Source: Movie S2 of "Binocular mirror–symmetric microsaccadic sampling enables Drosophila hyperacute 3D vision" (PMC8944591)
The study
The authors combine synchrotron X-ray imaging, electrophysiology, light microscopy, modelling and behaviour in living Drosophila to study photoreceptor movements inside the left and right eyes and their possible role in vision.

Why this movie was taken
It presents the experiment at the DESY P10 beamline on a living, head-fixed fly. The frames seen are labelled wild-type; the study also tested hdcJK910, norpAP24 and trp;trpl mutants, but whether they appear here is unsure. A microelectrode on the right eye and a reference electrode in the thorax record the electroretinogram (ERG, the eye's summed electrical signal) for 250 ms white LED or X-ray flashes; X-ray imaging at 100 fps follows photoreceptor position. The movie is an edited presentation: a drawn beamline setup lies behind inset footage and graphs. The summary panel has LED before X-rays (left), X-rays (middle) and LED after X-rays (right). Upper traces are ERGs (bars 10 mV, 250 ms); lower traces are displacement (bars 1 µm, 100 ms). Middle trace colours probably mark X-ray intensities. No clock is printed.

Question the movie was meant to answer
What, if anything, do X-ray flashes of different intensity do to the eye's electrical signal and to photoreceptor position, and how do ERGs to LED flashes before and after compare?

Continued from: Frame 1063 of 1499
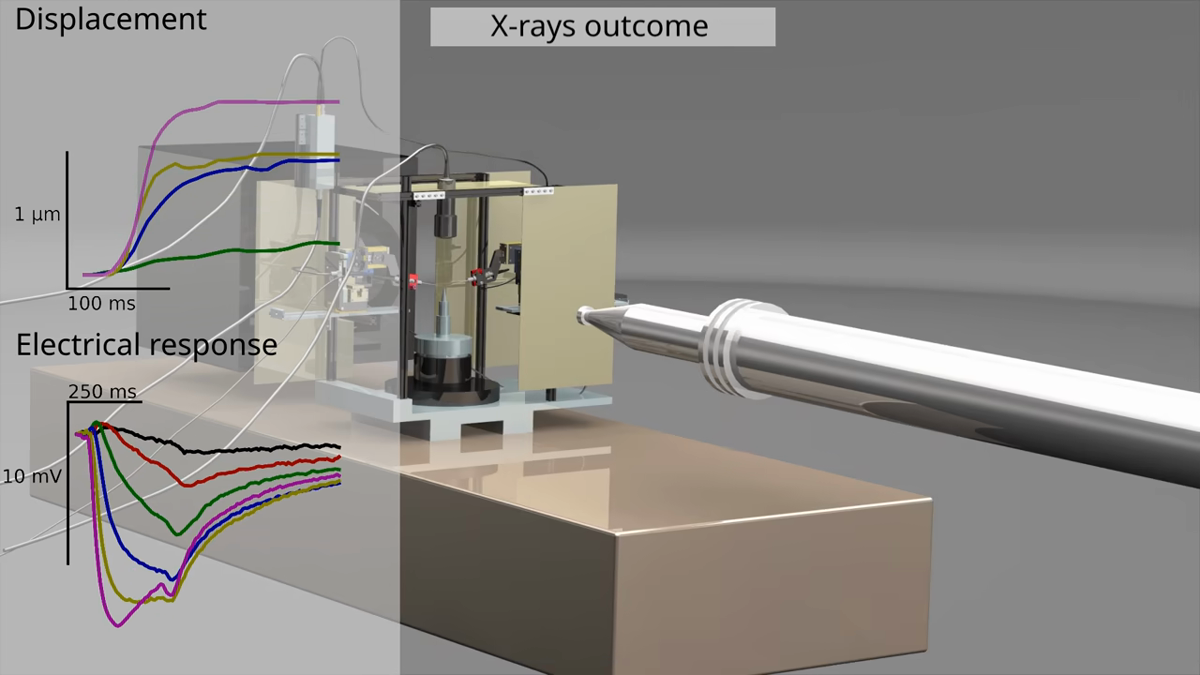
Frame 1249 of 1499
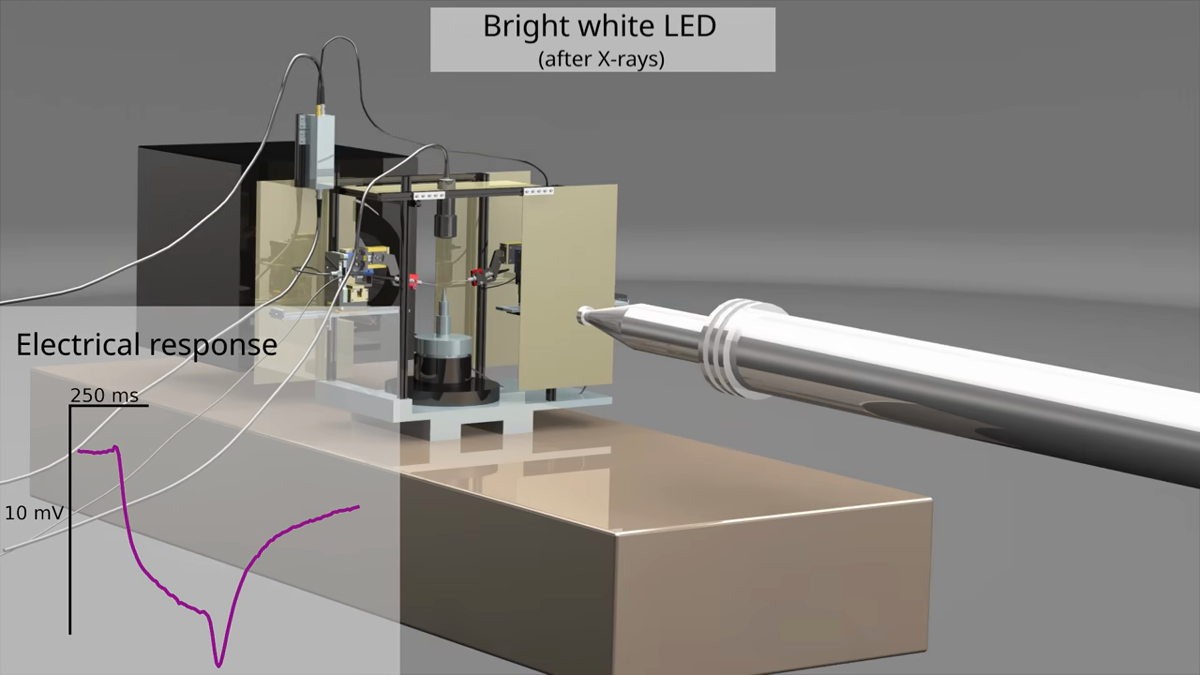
The eye's LED response after X-rays is presented as a normal two-stage signal, but it matches the earlier one too exactly to count as an independent test of recovery. After a flat baseline and barely resolved on blip, the average ERG falls steeply, then sags to about 7 mV down, dips another 2.3 mV at flash end, and recovers to about 2.4 mV down some 450 ms after the trough. That is the shape of working phototransduction and a working histamine synapse.

However, this average stays within about 0.03 mV of the pre-X-ray average throughout and repeats its small notches and noise. The individual recordings, which differ from each other by nearly 3 mV, also overlie the earlier ones, including a sharp notch in the largest. A living eye does not reproduce its noise, so the same recordings were probably drawn twice. Whether X-rays left any loss of sensitivity or synaptic transmission therefore cannot be read here.

The X-ray series gives the better evidence: if its steps were recorded in the order shown, the photoreceptors gave their largest response last, with an off dip and repolarization, so transduction survived at least that long. Mechanical recovery remains untested.

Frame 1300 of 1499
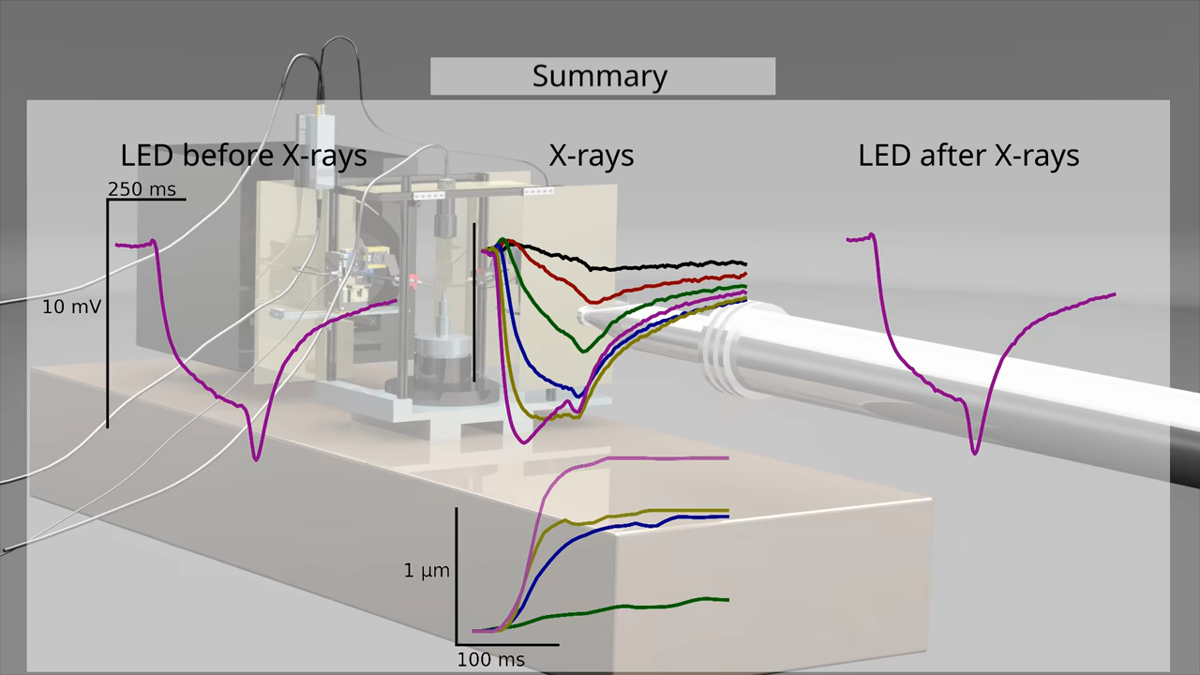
The eye makes no new response here, and the side-by-side panel does not strengthen the case that its light response recovered. Both average LED ERGs fall to about 7 mV, dip to about 9.3 mV at flash end and return to about 2.4 mV below baseline. The right-hand curve again repeats the left one down to its fine noise, apart from a baseline shortened by roughly 45 ms. It looks like the same data plotted twice, so the apparent absence of acute loss in the photoreceptors and lamina synapses is the presenters' claim rather than something this movie shows.

The X-ray voltage bar is drawn shorter, so the traces look more alike in size than they are: maximal X-rays drive about 12 mV. The LED's sustained fall thus lies well below what the eye can produce, and a genuine repeat at this level should probably have revealed a marked loss of sensitivity.

Movement begins after a similar short delay at all three higher intensities, supporting a phototransduction trigger, probably PIP2 cleavage. No LED displacement is shown, so mechanical recovery, and whether ordinary light moves the photoreceptors likewise, cannot be judged here.

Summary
Fly photoreceptors use rhodopsin, Gq and phospholipase C to open TRP and TRPL channels, then signal to the lamina with histamine. PIP2 cleavage is also thought to contract their microvilli. Times below are within traces, because the movie is edited.

Before X-rays (frame 205), an LED flash drove a fall of about 7 mV, a strong lamina off transient and slow recovery. Six X-ray steps (frames 292–1060) then gave peak ERG falls of about 1.2, 3, 6.3, 9, 10.5 and 12 mV, turning towards baseline near flash end, about 270 ms after the decline began. At maximal intensity, the ERG peaked about 100 ms into its fall and sagged during the flash, probably through calcium-driven adaptation.

Displacement, measured in the top four steps, reached about 0.23, 0.84, 0.9 and 1.3 µm. In the top three it began after about 30 ms and plateaued. Under very bright and maximal X-rays, the image itself shows a fan of radial bands, probably photoreceptor columns, shifting in step with the plot. The LED response plotted after X-rays (frame 1249) duplicates the first, noise included.

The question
The movie answers clearly that X-ray flashes evoke graded, flash-locked ERGs (frames 520, 655, 790, 925, 1060, compared at 1063). It does not settle how LED ERGs compare before and after. The two sets coincide in average, individual recordings and fine noise (frames 205, 1249, side by side at 1300), so they are probably the same data drawn twice. If the X-ray steps were recorded in the order shown, the largest ERG coming last argues against early loss of phototransduction.

Movement is answered in part. Displacement increases with intensity (frames 562, 697, 829, 967), and tissue shifts are visible in the X-ray images, but it is unmeasured for the two dimmest steps and after flash end, and one recording inflates the maximal average. Rhodopsin activation and microvillar contraction are inferred; human rhodopsin expressed in cultured cells did not respond to X-rays [PMC11344346]. Mutant data, an LED displacement trace and later survival are not shown.

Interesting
1. Movement and voltage scale differently. From semi-bright to bright, displacement more than triples while the ERG grows by under half; at maximal intensity, the tissue holds its new position while the ERG sags. Contraction may follow PIP2 cleavage rather than channel current: elsewhere, it precedes the current and needs phospholipase C but not TRP or TRPL [PMC8945425]. Fairly sure of the mismatch, less of its cause. Test: pair finer tracking with a PIP2 reporter, with eye muscles silenced.

2. X-ray off transients are weaker than the pre-X-ray LED's, and missing from the very bright average. X-ray activation may end less abruptly or recruit lamina cartridges differently; because the later LED trace is not independent, a temporary synaptic weakening is not excluded. Fairly sure of the difference, unsure why. Test: record intracellularly from photoreceptors and lamina neurons with ERG-matched flashes.

3. X-rays drive larger ERGs than this LED. Penetrating X-rays may bypass lenses and screening pigment to reach more photoreceptors, or may simply be the stronger stimulus. The cause is a guess. Test: compare full intensity–response curves in pigmented and white-eyed flies, with a narrowed beam, and with a fresh LED recording after each step.

